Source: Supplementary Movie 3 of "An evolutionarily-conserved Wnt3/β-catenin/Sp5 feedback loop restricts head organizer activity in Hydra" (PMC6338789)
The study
The authors silence candidate genes, among them the transcription factor gene Sp5, by electroporating siRNAs into Hydra polyps. They then examine body form, gene expression and behaviour in intact animals and in animals regenerating their head after being cut.

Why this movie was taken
It is the scramble(RNAi) control, a head-regenerating animal given non-targeting siRNAs and filmed at 5 days post-amputation. A companion movie shows an HySp5(RNAi) animal at the same stage. In the related experiment the cut was mid-gastric, 24 h after two siRNA exposures; this is presumably the same here. It is a single view with no panels, printed labels, clock or scale bar. No fluorescent marker is described; the polyp looks whitish and the Artemia prey yellow-orange on a dark background. According to the paper, a Hydra has a head (a dome-shaped hypostome ringed by tentacles) at one end and a foot (basal disk) at the other. Strain, frame interval and duration are not stated.

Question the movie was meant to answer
How does a control animal behave when live Artemia are present, 5 days after amputation?

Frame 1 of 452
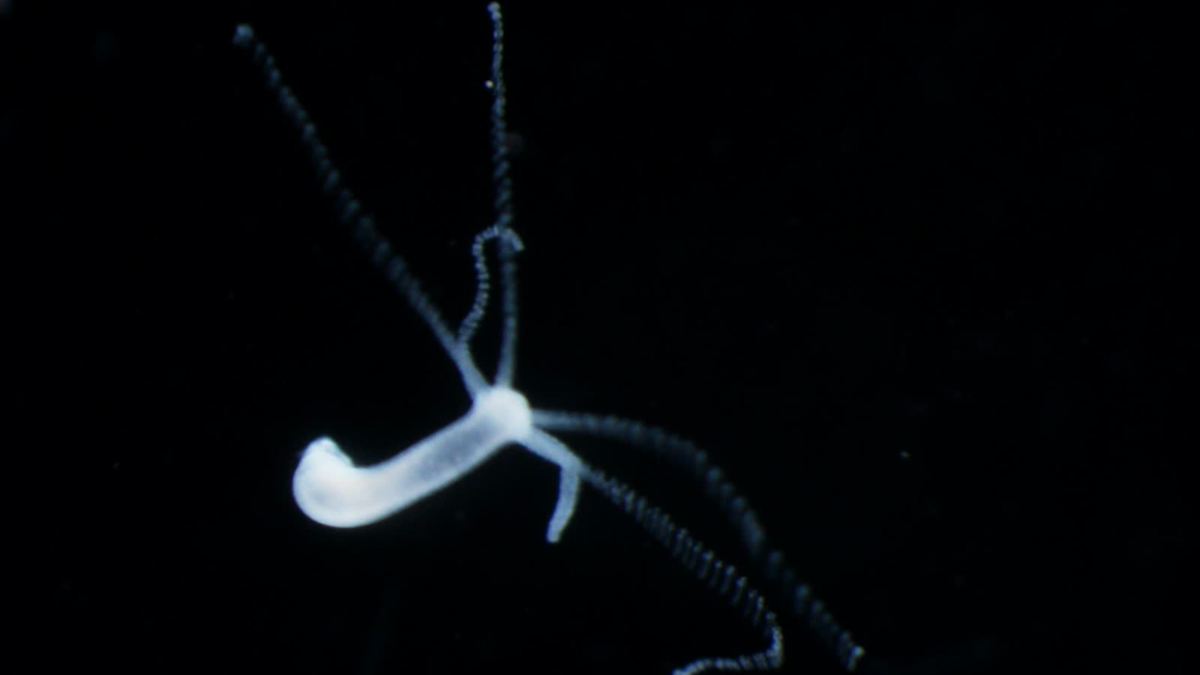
This Hydra is a tube of two epithelial layers, ectoderm and endoderm, around a gut cavity, with a basal disk at one end and a hypostome ringed by tentacles at the other. Tentacle ectoderm consists largely of battery cells, each housing several nematocytes and sensory neurons; their clusters probably give the extended tentacles their beaded look. In Hydra generally, touching prey triggers nematocyst discharge, and glutathione leaking from the wounded prey makes the tentacles bend mouthward and the mouth open. Feeding therefore tests whether the rebuilt head has working stinging cells, nerves, muscle processes and mouth. Because the siRNAs here are non-targeting, this animal provides the baseline for the Sp5-silenced polyp.

Five days after amputation, the animal has one head in view, a compact dome at one end of the column, with several long tentacles radiating from it. The opposite end, presumably the foot, is curled. Two shorter processes near the tentacle bases could be younger or partly contracted tentacles; overlap makes their origins uncertain. The polyp appears to be at rest in a fishing posture, its long tentacles relaxed and spread. No Artemia is evident yet, and a closed mouth cannot be confirmed at this scale.

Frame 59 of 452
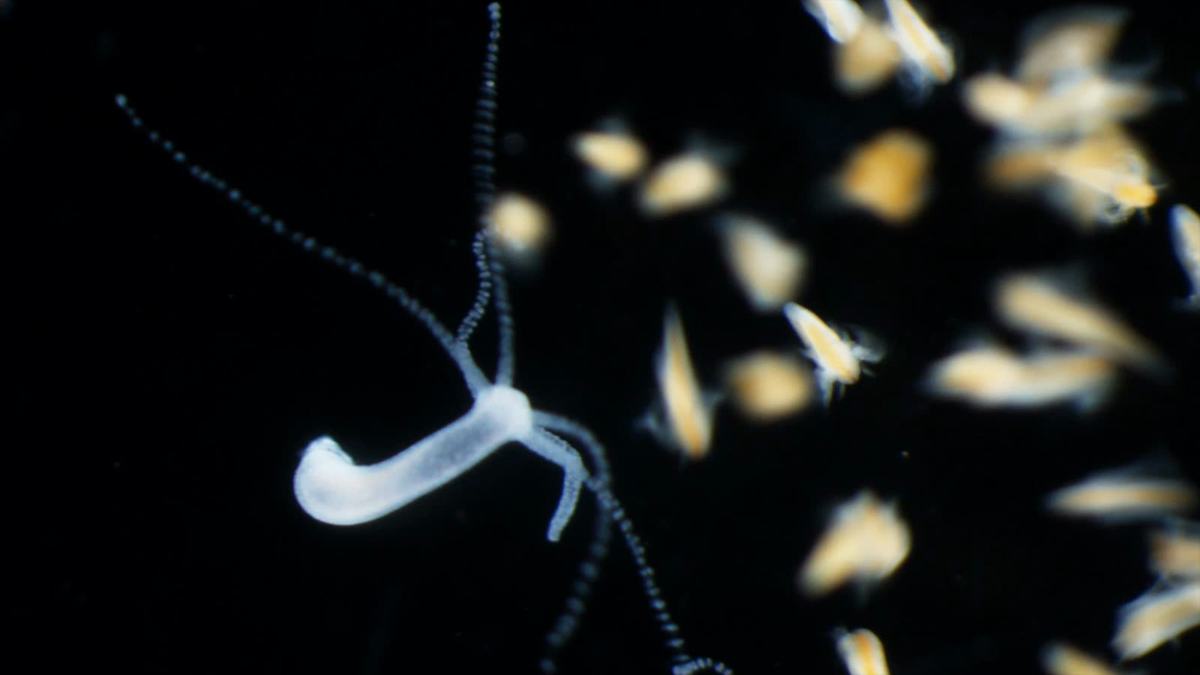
The polyp has prey within reach but has not started to feed. Artemia nauplii, their bodies coloured by yolk and their swimming antennae visible on the sharper ones, arrive singly and then as a crowd on the side the head faces. The column and hypostome hold still, and no tentacle curls toward the mouth.

The long tentacles swing away from the side the prey come from: the two nearest the swarm sweep round toward the foot end, and the one on the far side leans outward. This drift began before the first nauplius appeared and is shared by tentacles on both sides of the head, so water movement, perhaps from adding the prey, probably bends these relaxed tentacles. Slow muscle activity could contribute.

By the end, one blurred nauplius overlaps the upward tentacle and hides the curved tip of the small hooked process beside it. This may be first contact, but the prey could lie at another depth, and capture cannot be confirmed yet.

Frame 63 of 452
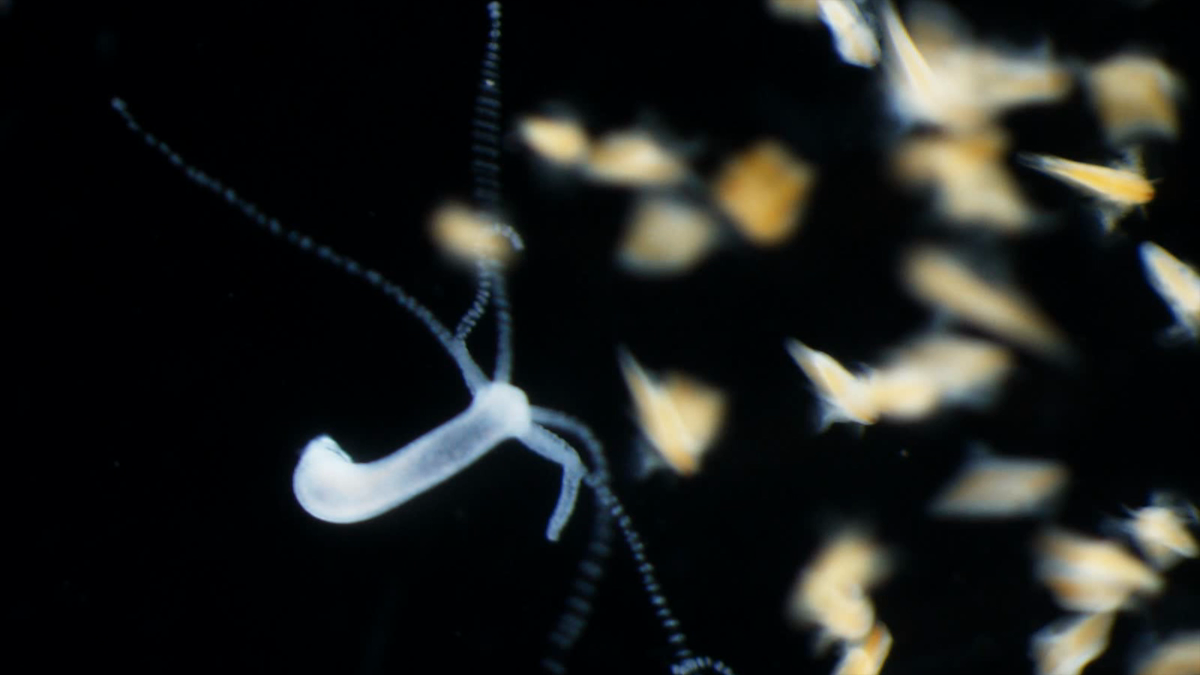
The polyp is still waiting rather than feeding, and the possible first contact now looks like a near miss. The blurred nauplius crosses the upward tentacle and keeps moving to its far side. The tentacle neither bends with it nor shortens. A nauplius held by discharged nematocyst threads would be expected to stop or drag the tentacle along, so this one probably swam at a different depth, which its blur against the sharper beaded tentacle supports. A light touch without firm capture remains possible.

As the nauplius leaves, it uncovers the curved tip of the small process, still hooked as before, so that tentacle has not responded either.

The other nauplii keep swimming, and several come closer to the head, yet the hypostome, column and remaining tentacles barely move. In Hydra generally, nearby prey alone does not trigger the full feeding response, so this stillness does not indicate a defect in the regenerated head.

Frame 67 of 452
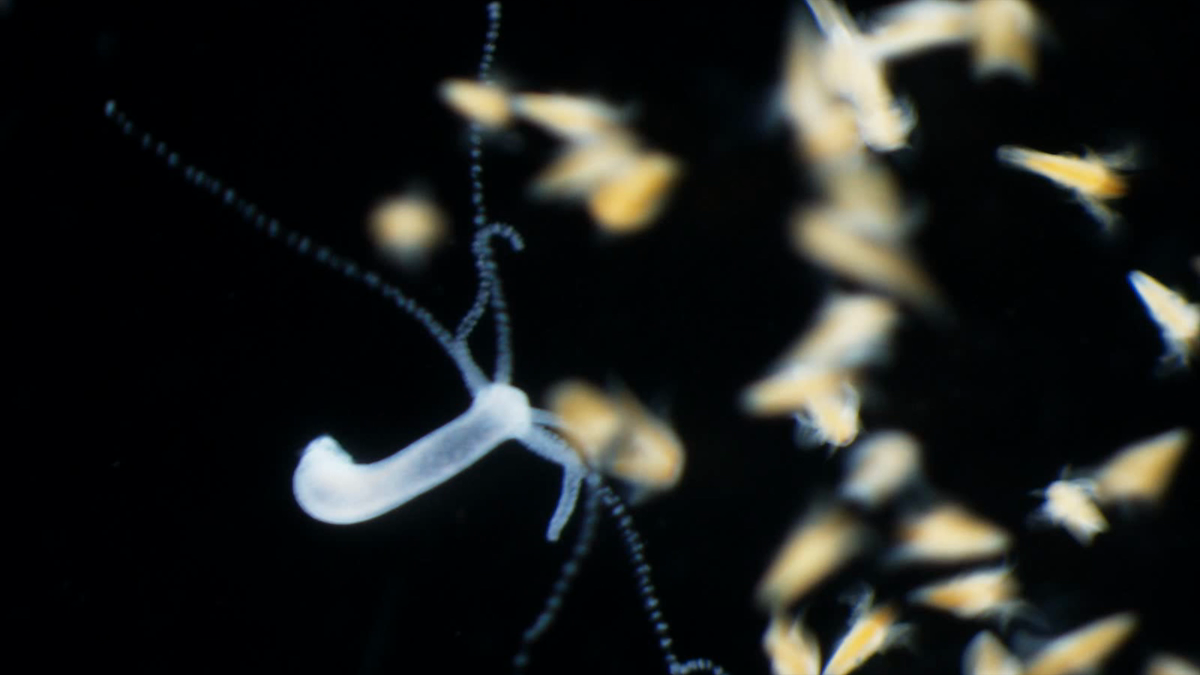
The polyp still shows no feeding response, although prey now cross its tentacles at two points. Two nauplii reach the prey-facing side of the head and cover the arched base of a long tentacle, while another crosses the upward tentacle. Neither tentacle shortens or curls toward the hypostome, so capture cannot be confirmed. These nauplii may be passing at another depth, or they may have only just touched. The nauplius that crossed earlier continues away, supporting the near-miss reading.

The upward tentacle bows slightly away from the swarm, and it begins to do so before the new nauplius overlaps it. The downward tentacle also swings a little farther toward the foot side. Water stirred by the swimming prey probably pushes these flexible tentacles, although slow contraction of their epithelial muscle cells is possible. The column and hypostome stay still, so there is no sign yet of a coordinated response across the regenerated head.

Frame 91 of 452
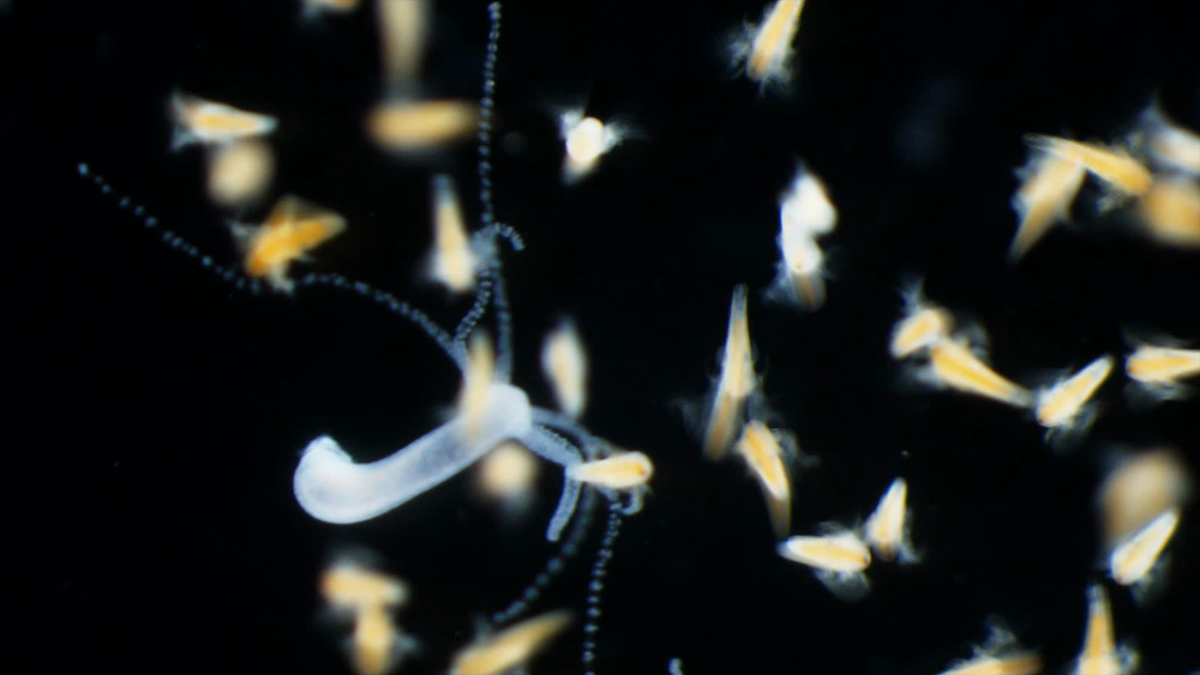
The regenerated tentacles now probably make their first captures. One nauplius settles against the long tentacle on the prey-facing side of the head and stays there, turning in place, while its neighbours swim on. The tentacle loops beside it, and its outer part jerks toward the foot side. A second nauplius reaches the far-side tentacle; soon afterward the tentacle kinks sharply beside it and its tip shifts, as if the prey were pulling on it. Staying put and deforming the tentacle were both missing from the earlier near miss.

The likely cause is nematocyte discharge on contact: in Hydra, some nematocysts pierce prey and inject venom while others entangle or stick to it. Discharge itself is not visible here, so entanglement without envenomation remains possible.

Neither tentacle has clearly shortened or carried prey mouthward, and the column and hypostome stay still. Any capture is therefore still local, without visible head-wide feeding. The blurred nauplii over the head and upward tentacle may simply be passing at other depths.

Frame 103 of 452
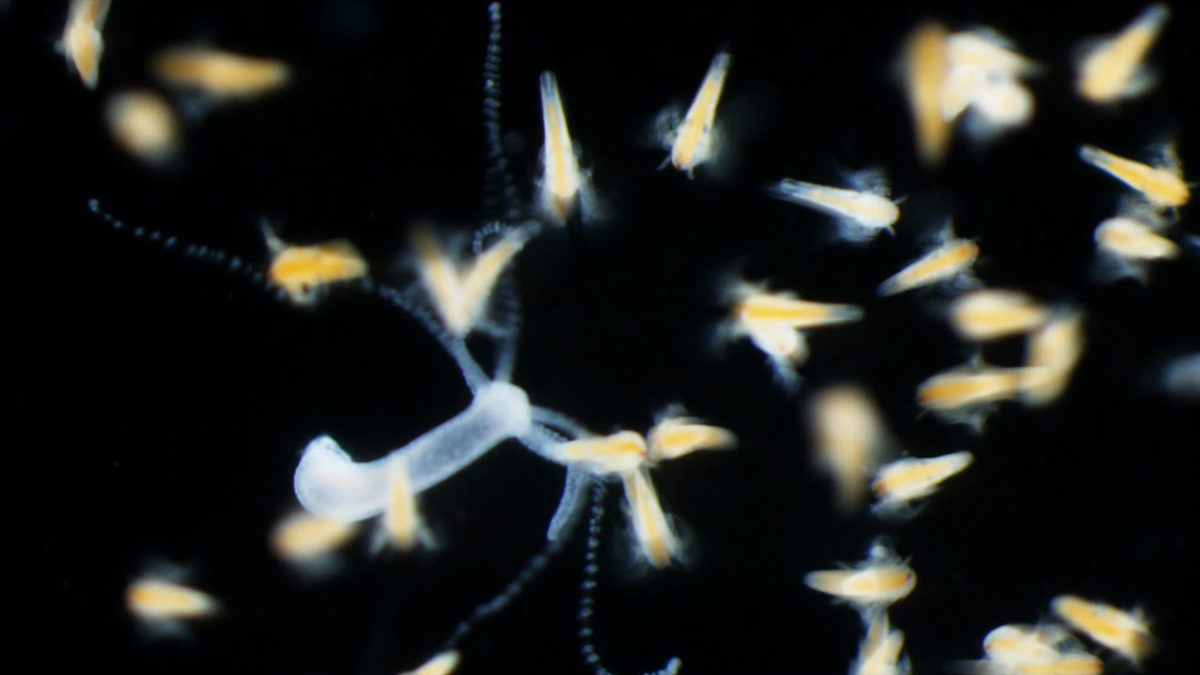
The tentacles are holding prey, which strengthens the capture reading, but the animal has not begun to swallow. The nauplius on the far-side tentacle stays attached for the whole interval, still turning, while the tentacle shifts with it and its tip is dragged along. Free nauplii swim off over the same period, so discharged nematocysts probably tether this one. Its continued movement suggests that any venom has not yet paralysed it.

The nauplius on the prey-facing tentacle also stays put and ends slightly nearer the head, as the loop beside it disappears. Early contraction of the tentacle's muscle processes could explain this, but so could the prey's own pulling. Two more nauplii come up against it without yet proving caught.

Two blurred nauplii now linger over the upward tentacle, whose lower part shakes quickly, perhaps a third capture site. The hypostome and column remain still, so tethering still precedes any visible mouthward transport.

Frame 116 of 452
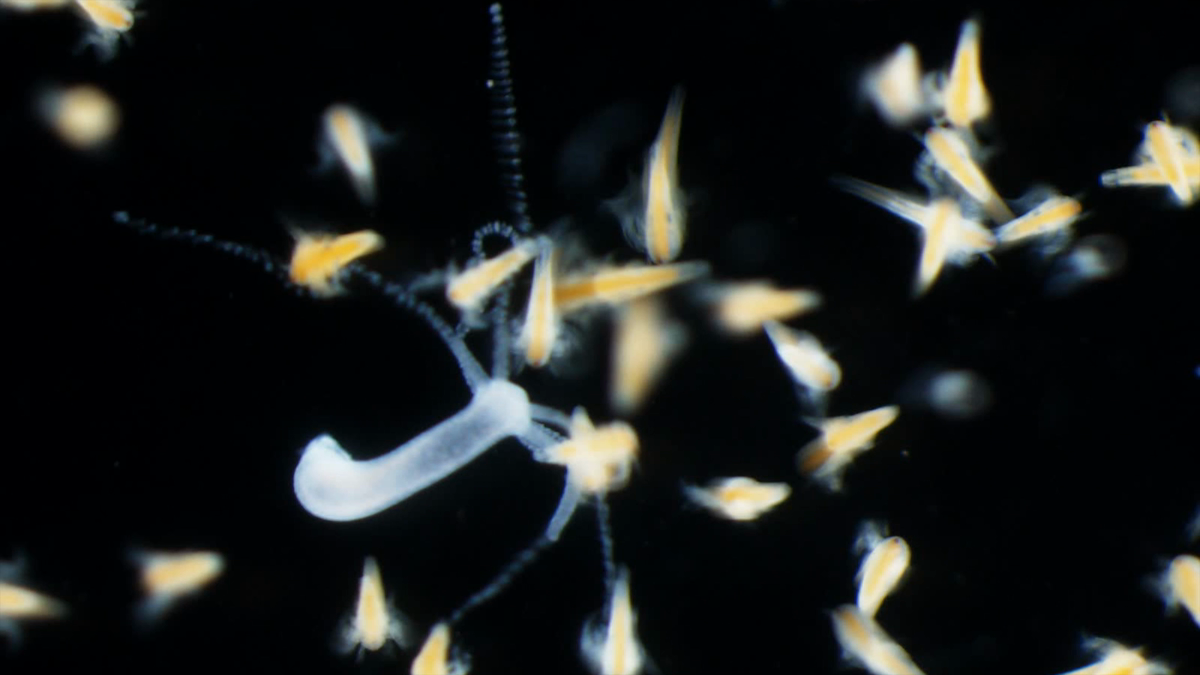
The polyp is still loading its tentacles with prey and has not begun to swallow. On the prey-facing side, the tethered nauplius is joined by a neighbour, and the two end tightly packed against the tentacle close to the head. Further nematocyte discharge as prey brush the same battery cells would explain this, although the pair may just be entangled. A third nauplius breaks away and ends over the downward tentacle, whose hooked end is no longer visible, so contact there was not a firm hold.

The far-side tentacle keeps its struggling prey, and its tip draws slightly headward, either from early contraction or from the prey's pulling.

Of the two nauplii suspected at a third capture site, one swims off. The other stays beside the small hooked process, making that a better candidate. Another remains at the outer part of a foot-side tentacle, possibly held there too.

Column and hypostome stay still, so a coordinated feeding response is not yet evident.

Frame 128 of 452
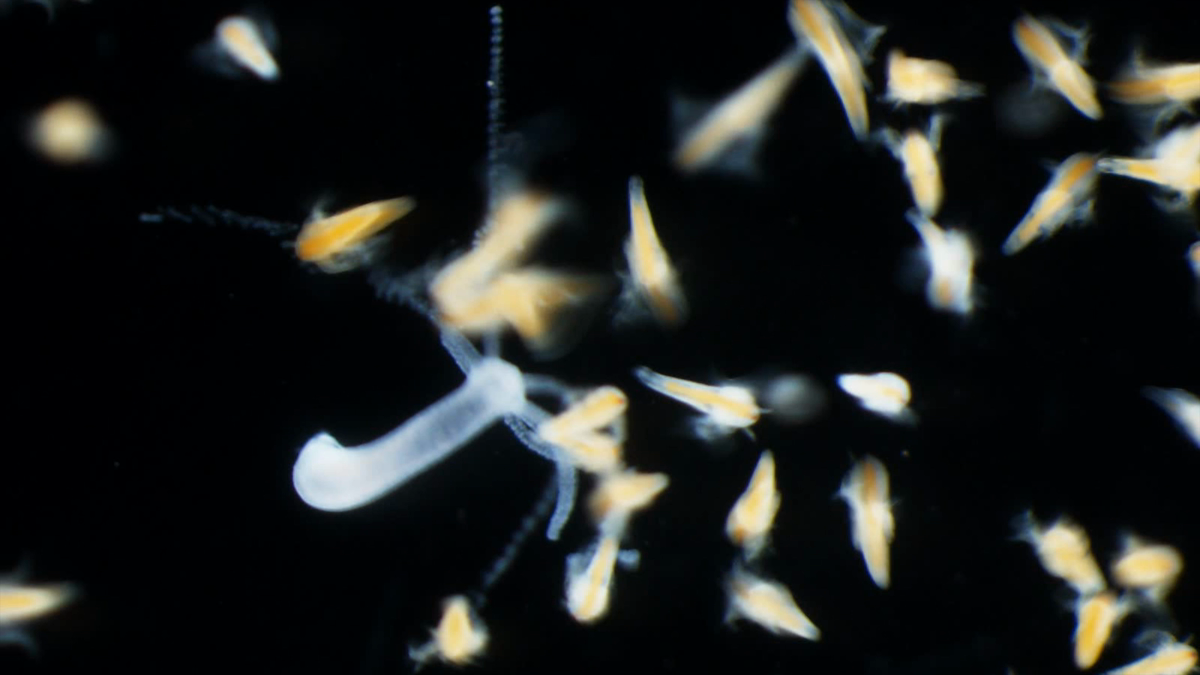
The tentacles now probably begin to reel in prey, although the polyp has not begun to swallow. The nauplius on the downward tentacle stays at its end and is drawn headward as the tentacle shortens and shakes. A knob beside it is probably the hooked tip reappearing. I noted that this prey broke away from the packed pair; it now appears caught by the downward tentacle instead. The nauplius on the foot-side tentacle also moves headward, and the far-side tentacle's tip creeps the same way. Shifts in several tentacles favour contraction of their epithelial muscle processes over prey pulling alone.

The upward tentacle shakes sideways from its lower part while nauplii struggle against it, which strengthens the third capture site. The packed pair stays held, and a newcomer reaches the gap below it, not yet clearly caught. The column barely shifts, and mouth opening cannot be seen.

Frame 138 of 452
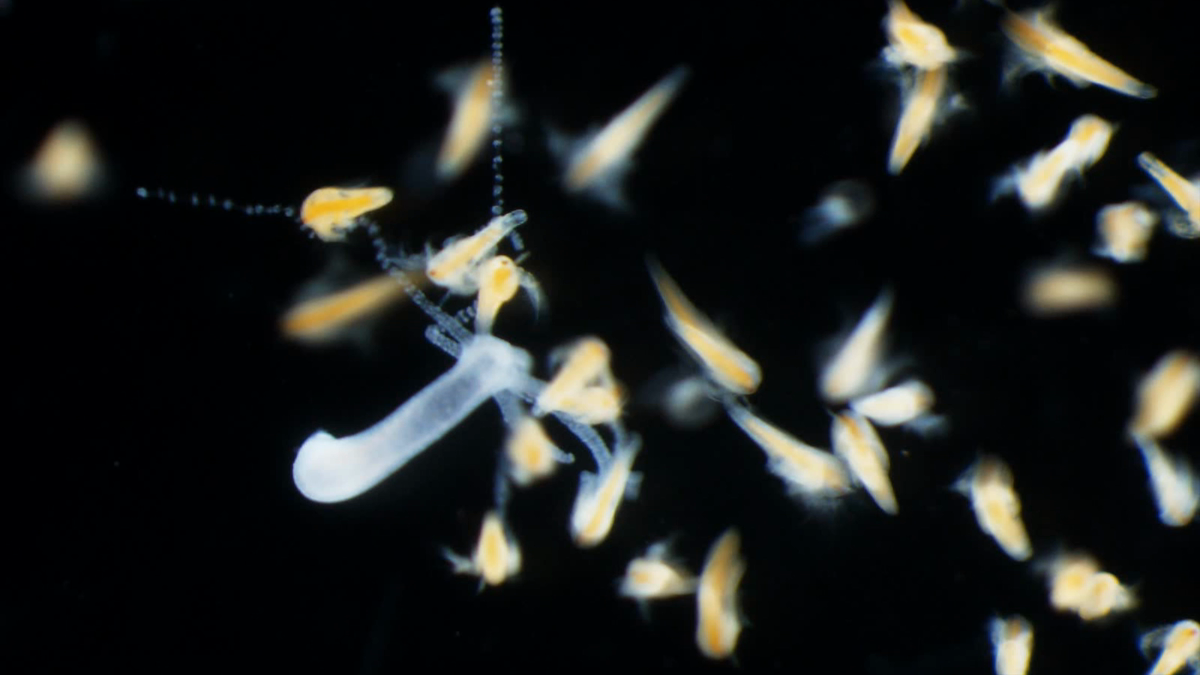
The polyp is now moving prey toward its mouth, though still without visible swallowing. The nauplius on the foot-side tentacle is drawn steadily closer to the head, and the one at the end of the downward tentacle also ends much nearer. Both tentacles shorten as this happens, so active contraction of their epithelial muscle processes is now a better explanation than the prey's pulling. The newcomer from the gap slips in beside the tentacle bases, where a curled tentacle end lies next to it; it is probably caught too.

Two nauplii stay at the small hooked process, one close to the head, while blurred neighbours move away, making the third capture site likely.

The far-side tentacle keeps its prey but remains long, so the headward creep I noted there was not sustained shortening. Transport thus differs between tentacles. The head end shifts and tilts slightly, perhaps from column muscle or tentacle tension; the mouth remains unresolved.

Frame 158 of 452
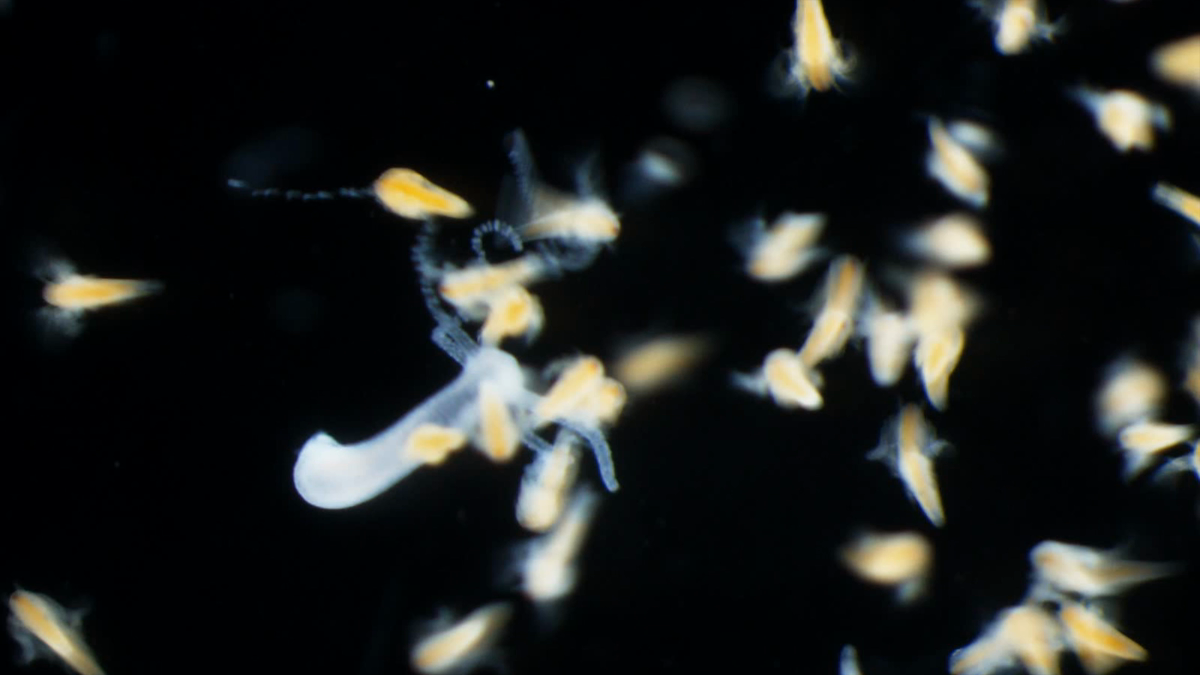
The polyp's feeding movements now spread to the upward tentacle, which contracts abruptly. That tentacle stays long and straight until a nauplius swims up beside it; then its tip drops rapidly and its beaded lower part coils into a loop near the prey held at the small process. The nauplius stops alongside and is probably caught. Such speed favours excitation of the epithelial muscle processes. In Hydra generally, touch and glutathione from wounded prey drive these movements, but which acts here is unknown.

The far-side tentacle, which had stayed long, now sweeps inward with its prey and probably shortens somewhat. The foot-side nauplius is drawn up but ends over the column, and the newcomer lies against the head end. Hauling is therefore not yet precise delivery to the mouth. The downward tentacle's end is now bare, its nauplius having shifted footward; a neighbouring tentacle may hold it instead.

Several tentacles are now active together, suggesting a coordinated response, though separate local captures could also explain it. The column barely moves, and swallowing is not visible.

